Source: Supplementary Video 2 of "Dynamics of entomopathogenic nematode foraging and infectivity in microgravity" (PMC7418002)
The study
The authors sent the insect-parasitic nematode Steinernema feltiae to the International Space Station in sealed tubes, with matching tubes kept on Earth, and test what microgravity and space flight do to its emergence, movement, host infection and development.

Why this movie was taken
It is the Earth control for Specimen 5, in which infective juveniles (IJs, the free-living, non-feeding stage) were stored without sand or an insect host in transparent polyacrylamide gel, about 4000 IJs/ml, 10 ml per 15 ml conical tube. The matching space tubes flew for 33 days; this one stayed on Earth. Space and control tubes were inspected at the same time, 3 days after the space tubes returned, before the seals were removed. The movie represents three replicate tubes. It is a single view with no fluorescent marker or stain; the paper's videos were taken with a hand-held USB microscope and/or a phone, so the whole view may shift. Frame interval, real duration and scale are not stated.

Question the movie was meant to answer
What is the condition of the control juveniles in the gel, and how much, if at all, do they move?

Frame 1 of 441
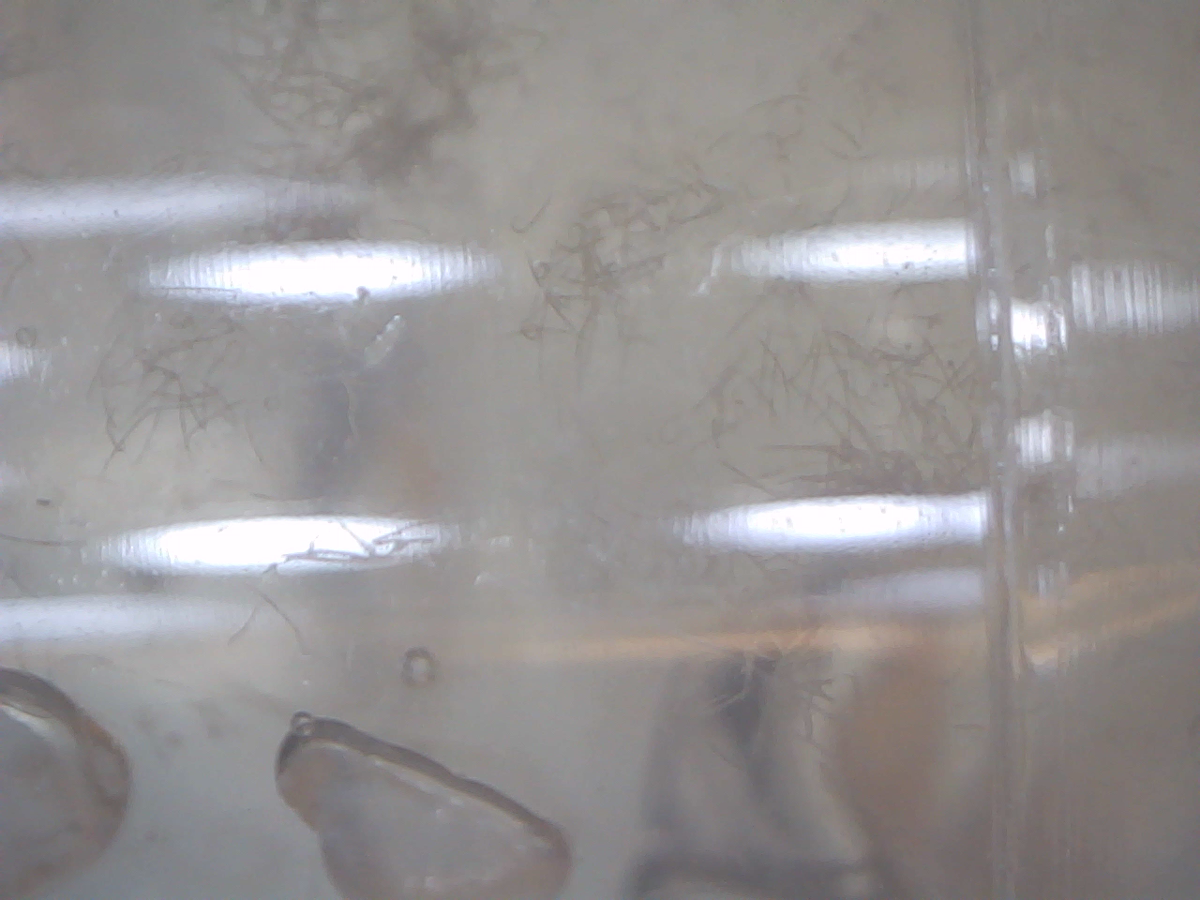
The living parts here are infective juveniles of *Steinernema feltiae*, thread-like worms that do not feed and live on stored lipid until they find an insect. In other work, each is shown to carry symbiotic *Xenorhabdus* bacteria in its gut, to be released once inside a host. A juvenile moves by contracting longitudinal muscles alternately on its dorsal and ventral sides against a pressurised body cavity and stiff cuticle, so that bends travel along the body and push on the surroundings. The hydrated gel keeps the worms moist and gives them something to push against, but offers no prey, so any movement draws on a finite reserve. This Earth control provides the baseline of posture and activity for judging the flown tubes.

After the storage period, the juveniles still have slender, apparently intact bodies, and they lie unevenly, in loose tangles separated by nearly empty gel. Many are gently curved or bent, while others are nearly straight. The patches may reflect aggregation, uneven mixing or confinement along gaps in the gel; this frame cannot separate these. Nor can it distinguish living from dead: straightness can accompany quiescence or death, and a bend may be a held posture. Changes in individual body shape will be the test.

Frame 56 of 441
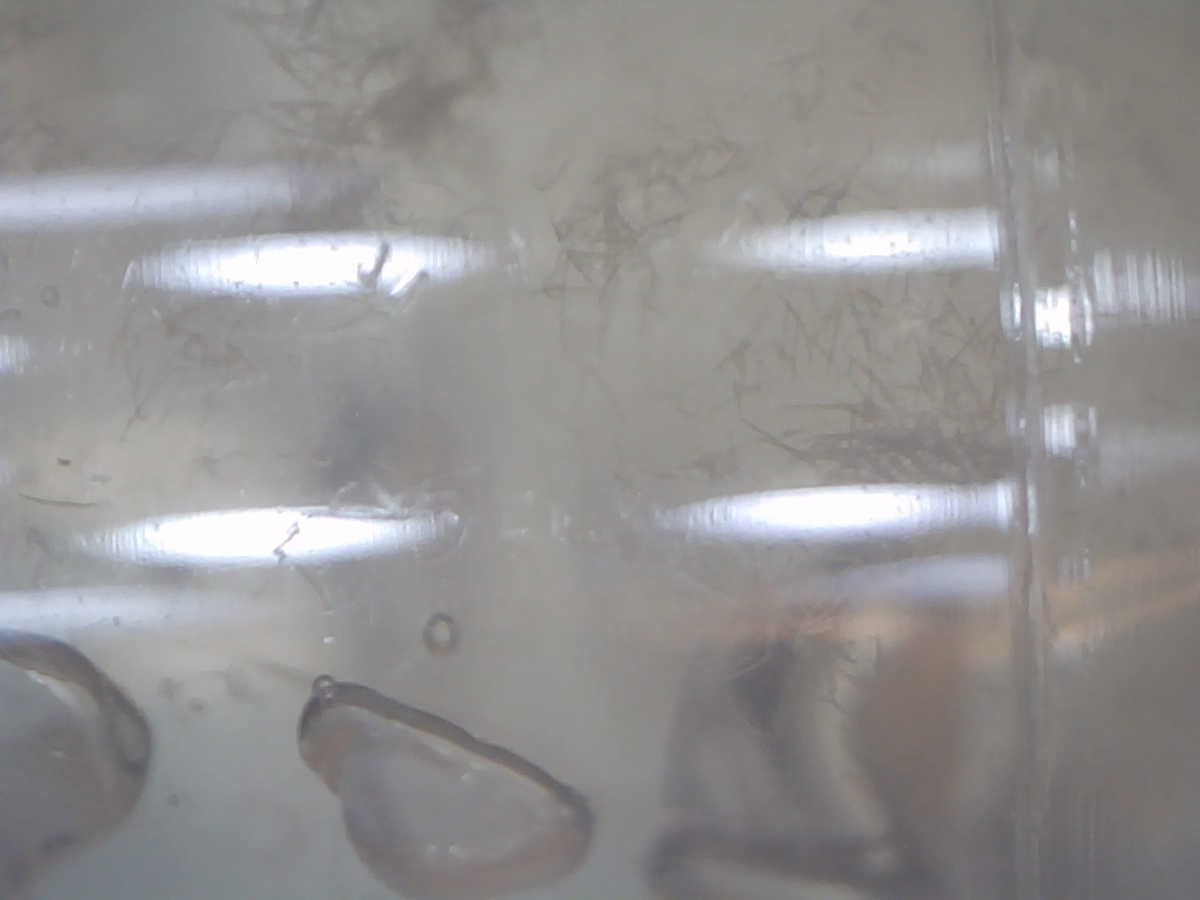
Most juveniles hold still over this stretch, but a few appear to bend slowly. The view stays almost fixed for about the first 37 frames, so shapes can be compared directly. The worms beside the wall ridge and the long ones of the central tangle keep their bends and crossings. In contrast, a thin thread hanging from the central tangle shifts its free end, and worms in the upper tangle change shape more than the neighbours alongside them. Nobody crawls away. Muscle contraction is the likeliest cause, since the surrounding gel does not deform, although both places are slightly blurred. Late in the interval worms and large gel voids shift together as the tube or camera is moved, while the reflections shift less, and the altered view makes some tangles look rearranged or faint.

The general stillness fits quiescence, in which a non-feeding juvenile spares its lipid when no host cue is present. *S. feltiae* is considered an intermediate forager in other work, alternating pauses with searching. Stiff gel or low oxygen in the sealed tube could also hold worms still, and dead ones would look the same. The slow bending suggests that at least some are alive.

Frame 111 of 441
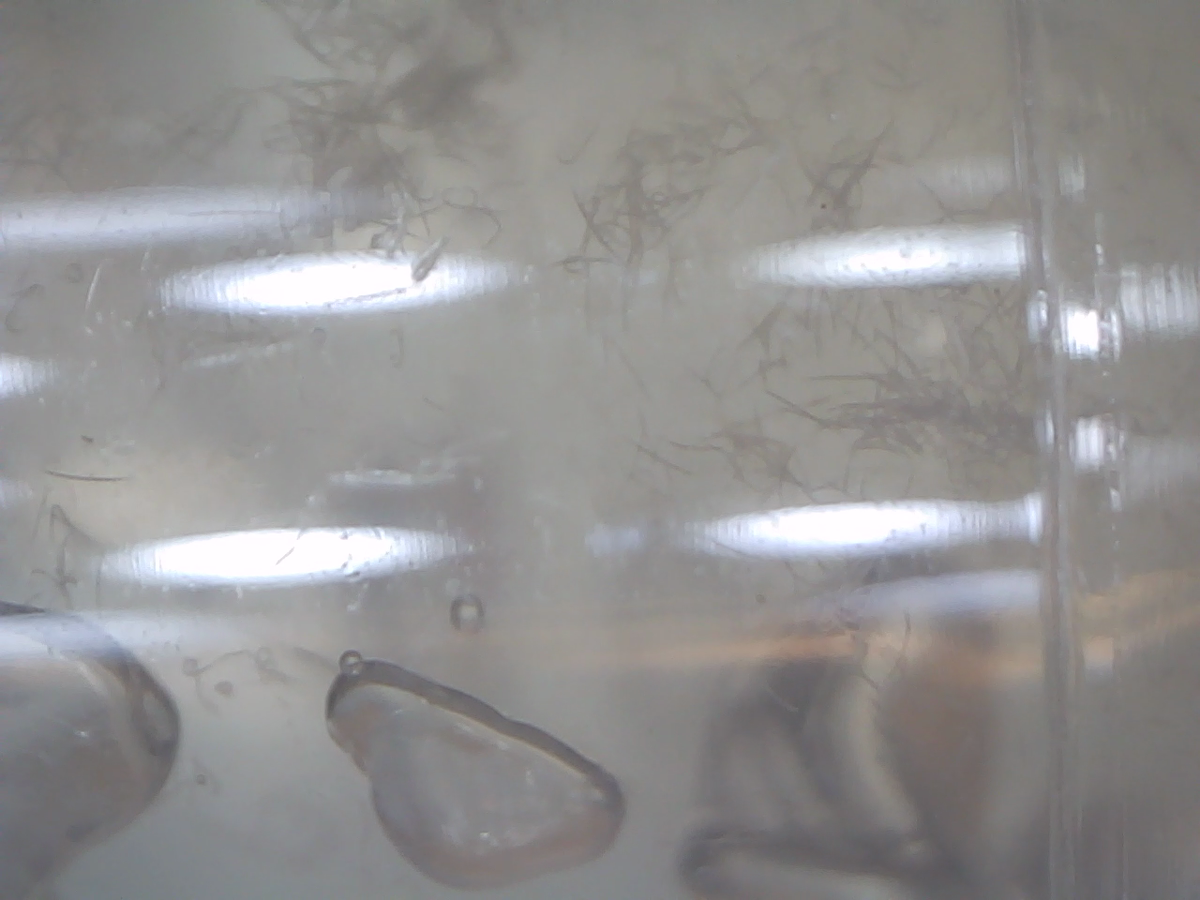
The juveniles show no clear bending or crawling while the tube is being turned, and the tangles ride with the gel as though embedded in it. As the view tilts one way and partly back, worms near the upper tangle come into sight with curved and hooked bodies, one of them with a coiled end, and others fade. The reversal points to changing angle and glare rather than worms travelling. The larger groups keep their main crossings, so the gel is probably supporting the worms against sinking and preserving their patches.

The handling also acts as a weak, unplanned stimulus, and no burst of thrashing follows. Because gel and worms move together, little shear would reach the touch-sensitive neurons, so this says little about responsiveness. Slow bending like that suspected in the first stretch could be hidden by the turning. The curved bodies show that not all the worms have relaxed straight, a posture often seen in dead *Steinernema* juveniles in other work, but a bend held by gel could persist after death.

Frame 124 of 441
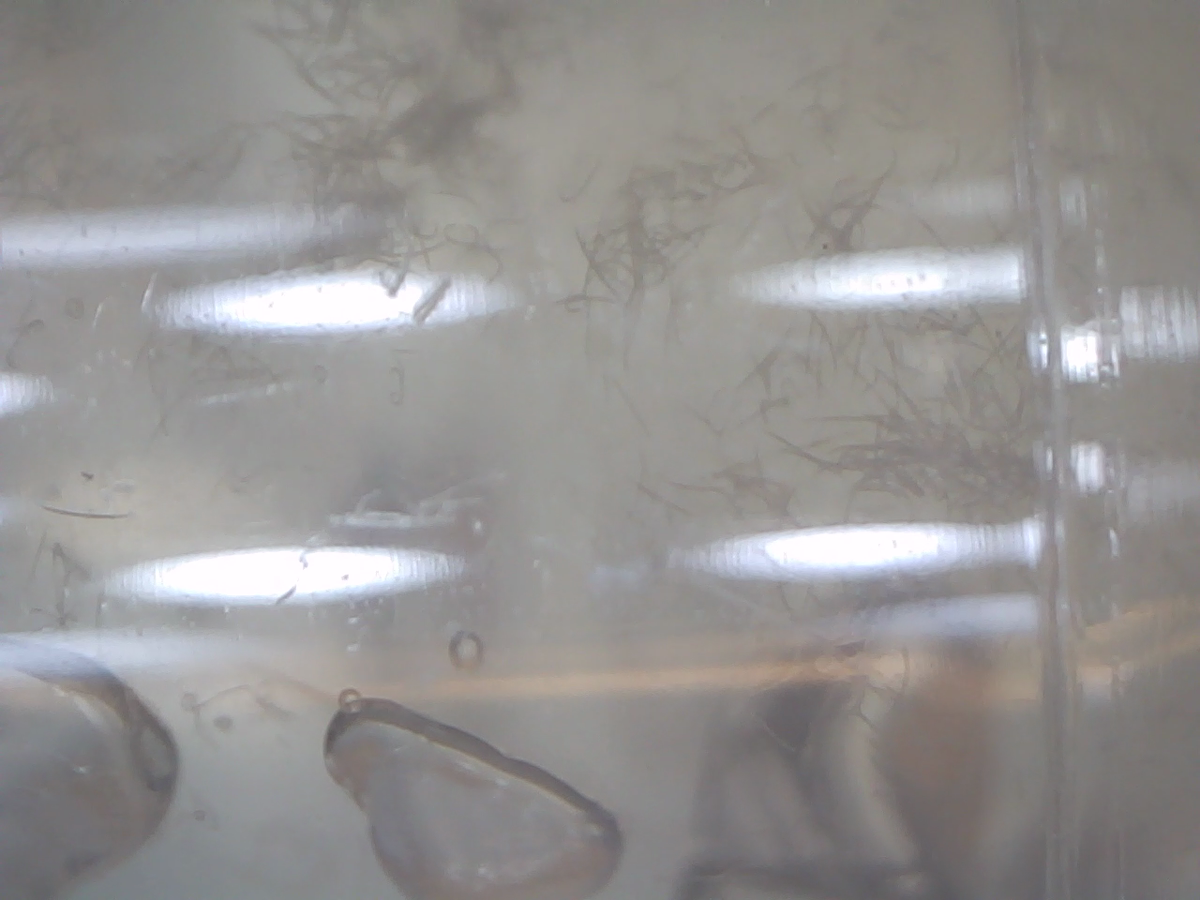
The juveniles hold their postures over this short stretch: no body wave, head swing or crawl can be made out. In the dense tangle beside the ridge of the tube wall, the long, gently bent worms keep the same outlines and crossings while the whole group slides slowly one way with the gel voids. Upper tangles shift by a slightly smaller amount, as expected from another small tilt of the tube or camera. The small loop at the edge of the central tangle also keeps nearly the same form.

A lone, shallowly curved thread away from the tangles also keeps its curve as it is carried along. If it is a juvenile, being wedged among neighbours cannot be the whole reason for the stillness, but it could equally be a fibre or a mark near the wall. The interval is only 13 frames of unknown duration, perhaps shorter than one slow bending cycle, so it adds little on whether the still worms are quiescent, restrained by gel, short of oxygen or dead.

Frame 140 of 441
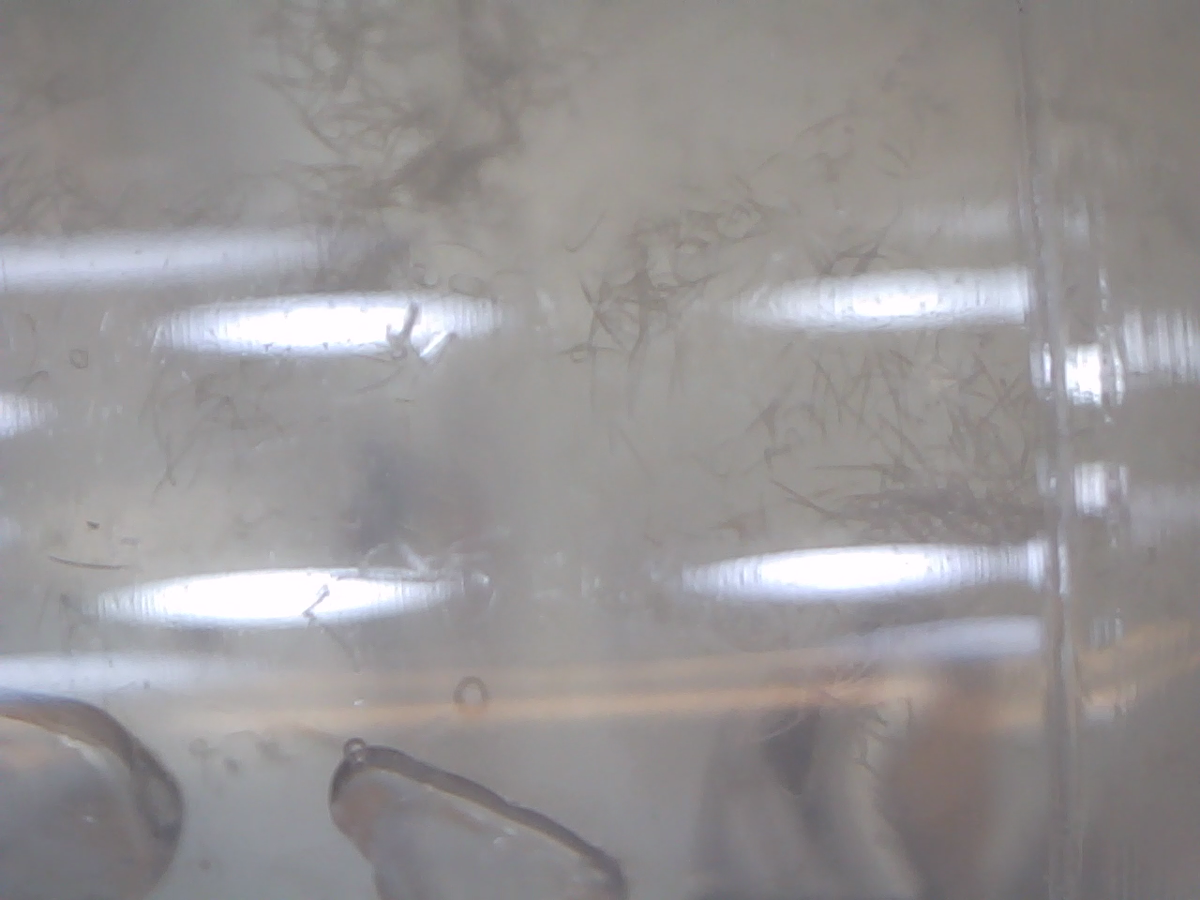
Most juveniles remain still relative to the gel, with no body wave, head swing or crawl. After a near pause, the tube or camera tilts again, and the central tangle, the dense tangle beside the wall ridge and the gel voids all move the same way by nearly the same amount, about twice as far as the reflections. The long worms along the edge of the dense tangle keep their bends and crossings. This shared displacement strengthens the view that the gel holds the worms in place, since sinking or crawling animals would separate from one another.

The small loop at the edge of the central tangle seems to close from an open hook, which could be slow bending or only a new viewing angle. One kinked, thread-like outline in a bright reflection also seems to change shape, but the reflection slides over it as it changes, so this is not good evidence of muscle-driven bending. The lone thread, possibly a juvenile but not securely identified, keeps its shallow curve. Holding still in a supporting gel needs no muscle activity, so the still majority could be quiescent, restrained, short of oxygen or dead.

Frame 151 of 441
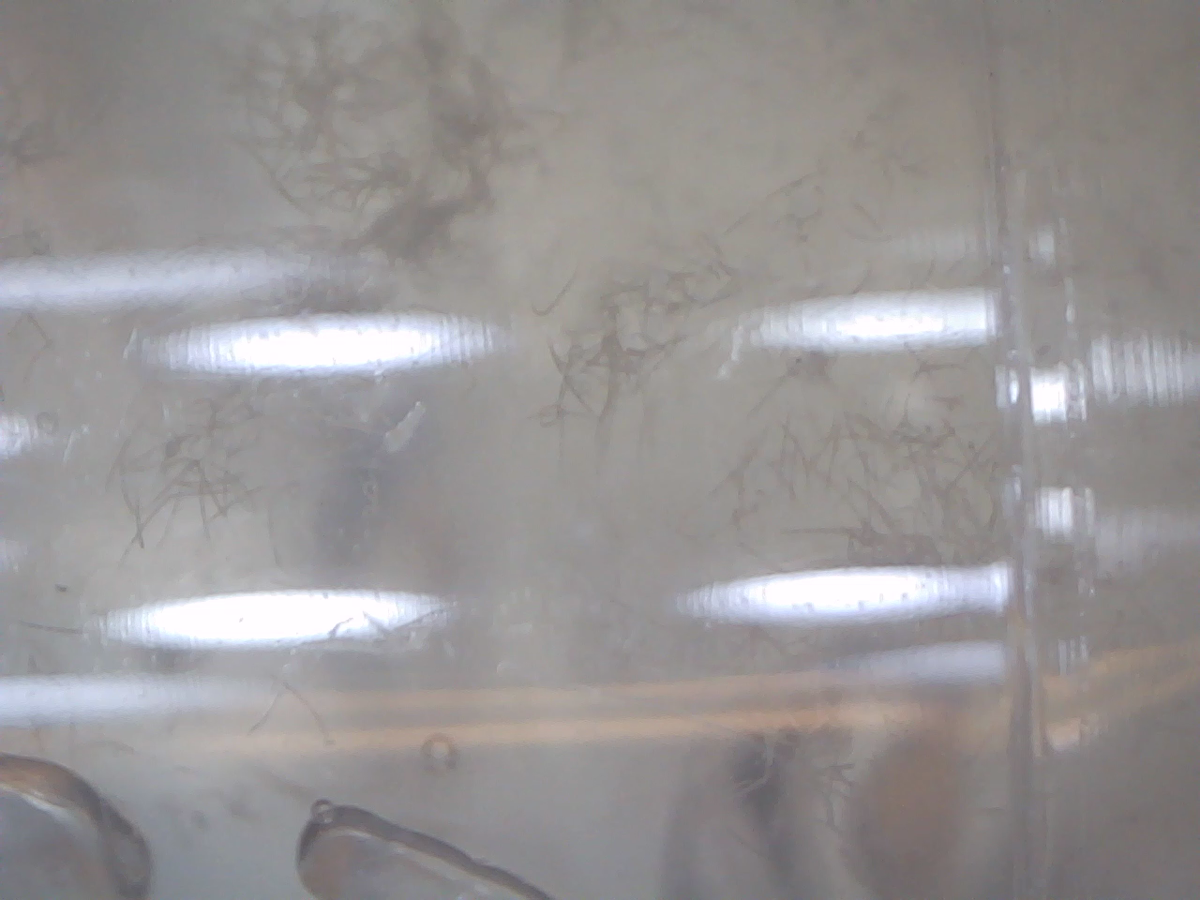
The juveniles show no clear body wave, head swing or crawl, and what mainly changes is the view of them as the tube turns slightly further. The central tangle, the worms beside the wall ridge and the gel voids drift together, quickly at first and then more slowly, with a sideways slip at the end. The worms above the dense band keep their zigzag crossings. The dense band itself seems to thin only because it turns into glare, so it is not dispersing. On the opposite side, a once-faint tangle sharpens into separate, gently curved juveniles, which look slender and intact.

A kinked outline emerging from the lower reflection keeps its two-armed form, perhaps two crossed juveniles, which fits the earlier apparent bending being glare. The paler fragment leaving the upper reflection is probably a wall mark or gel flaw. The turning has provoked no visible burst of activity, but worms carried along with their gel are barely stimulated, and slow bending would be hard to see here. Quiescence, restraint, low oxygen and death all remain possible for the worms that keep still.

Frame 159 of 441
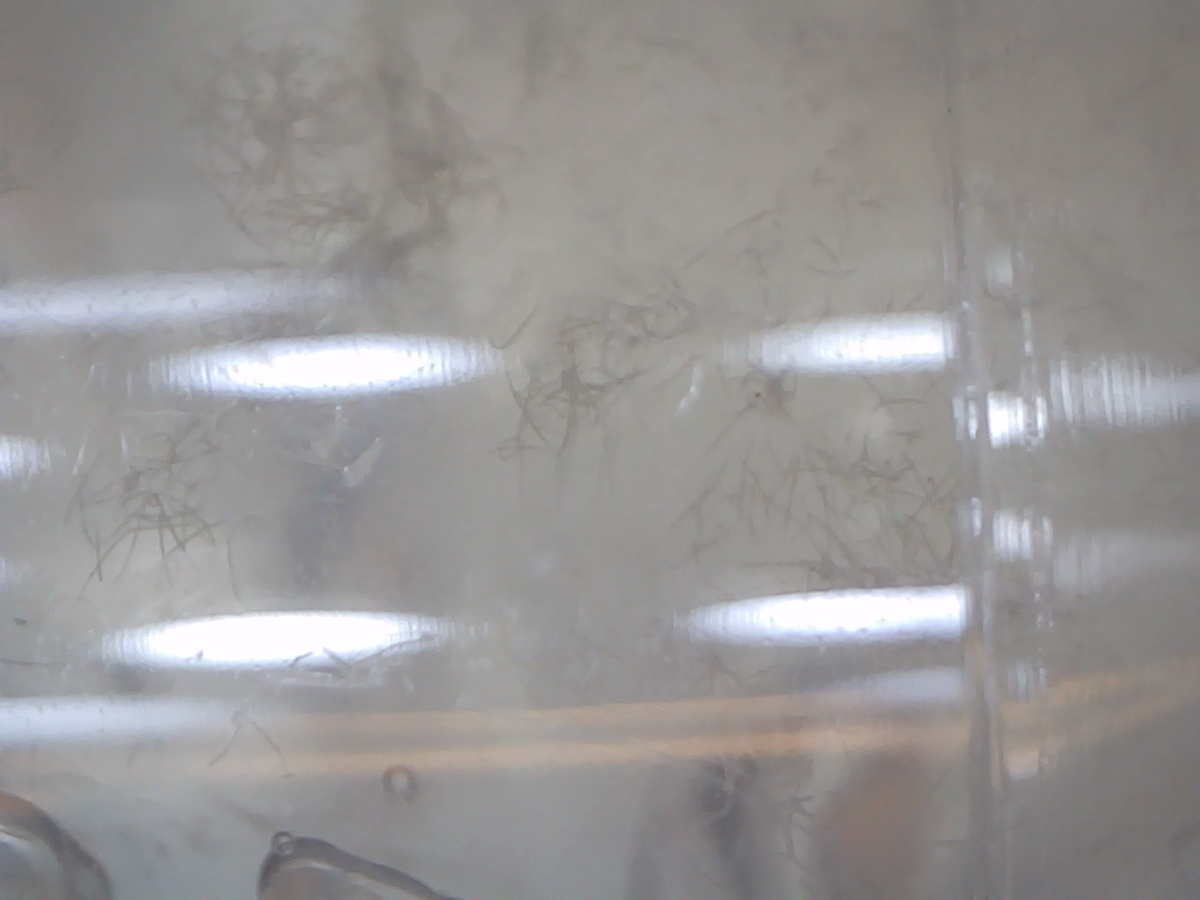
The juveniles make no clear movement of their own over these eight frames: no bend is seen travelling along a body and no worm changes place among its neighbours. The upper tangle, the worms beside the wall ridge, those in the central tangle and the gel voids all shift by nearly the same amount as the tube or camera moves, slowly at first and then faster, while the reflections lag. The worms lie at several depths yet move as one block, which is what a firm gel holding them would produce. The hooked juvenile at the edge of the central tangle keeps its hook, and the two-armed outline keeps its angle, supporting the reading that its earlier bending was glare.

A small spray of threads around a dark speck becomes clearer as the reflection slides off it. These are probably juveniles clustered at a particle or gel flaw, exposed rather than newly gathered. The curves persist whether muscles or gel hold them, so for these worms quiescence, restraint and death remain unseparated.

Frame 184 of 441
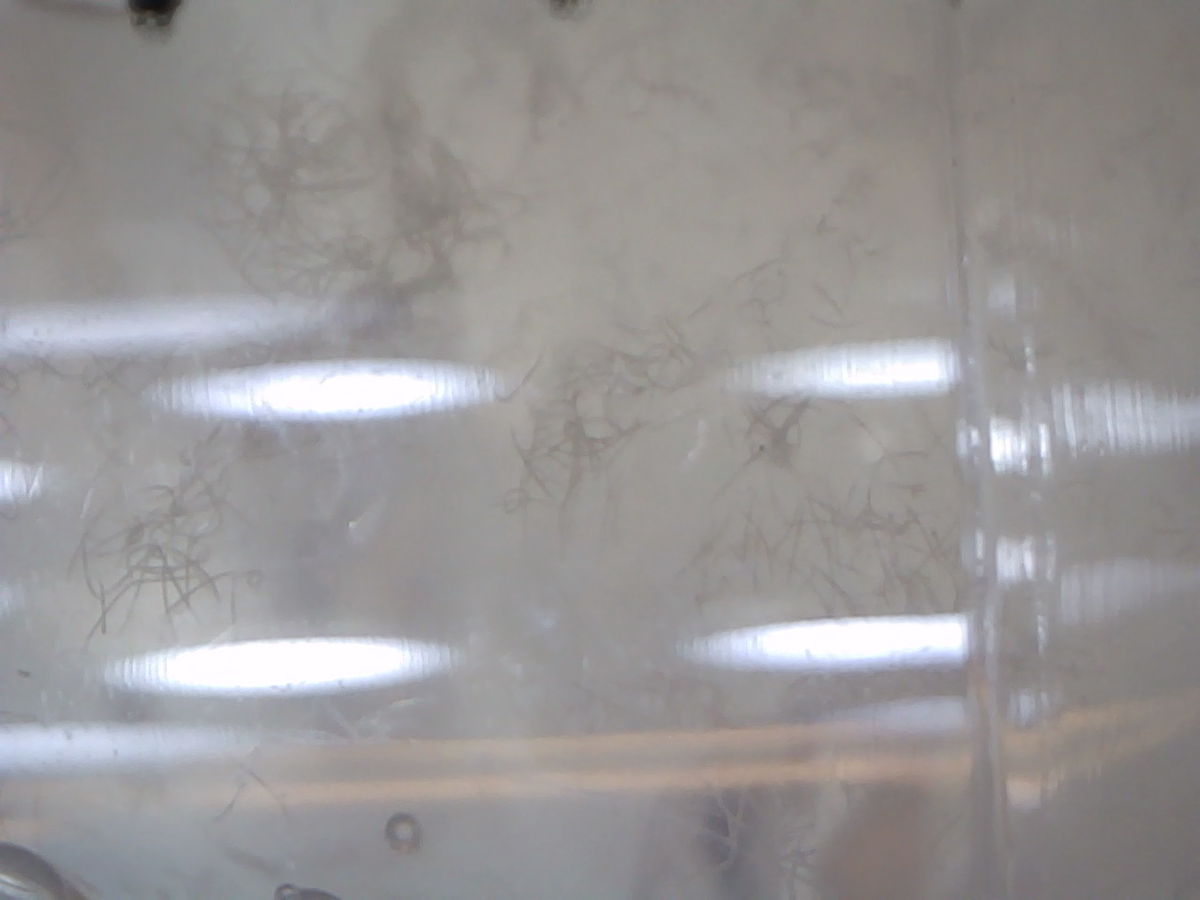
The juveniles show no clear body wave, crawl or head swing of their own. They barely shift through most of the interval, and over that steady part the central and far tangles keep their shapes; then they ride quickly in one direction as the tube or camera is moved again. The tangle away from the wall ridge, the worms beside the ridge and the gel voids travel together, while the reflections lag. The long worms fanning from the lower edge of that far tangle keep their crossings and bends throughout, as expected if the gel is carrying them.

Beside this tangle a small ring sharpens at the end of a thin thread. A ring lay beside this tangle at the start and is faintly visible during the steady spell, so better focus explains its appearance; it may be a juvenile with a coiled end or a small gel void touching a worm. The threads around the dark speck show more clearly as the glare moves off and stay joined to it, supporting exposure rather than gathering. Stillness over so short a spell is compatible with a pause between slow bends as well as with quiescence, restraint, low oxygen or death.

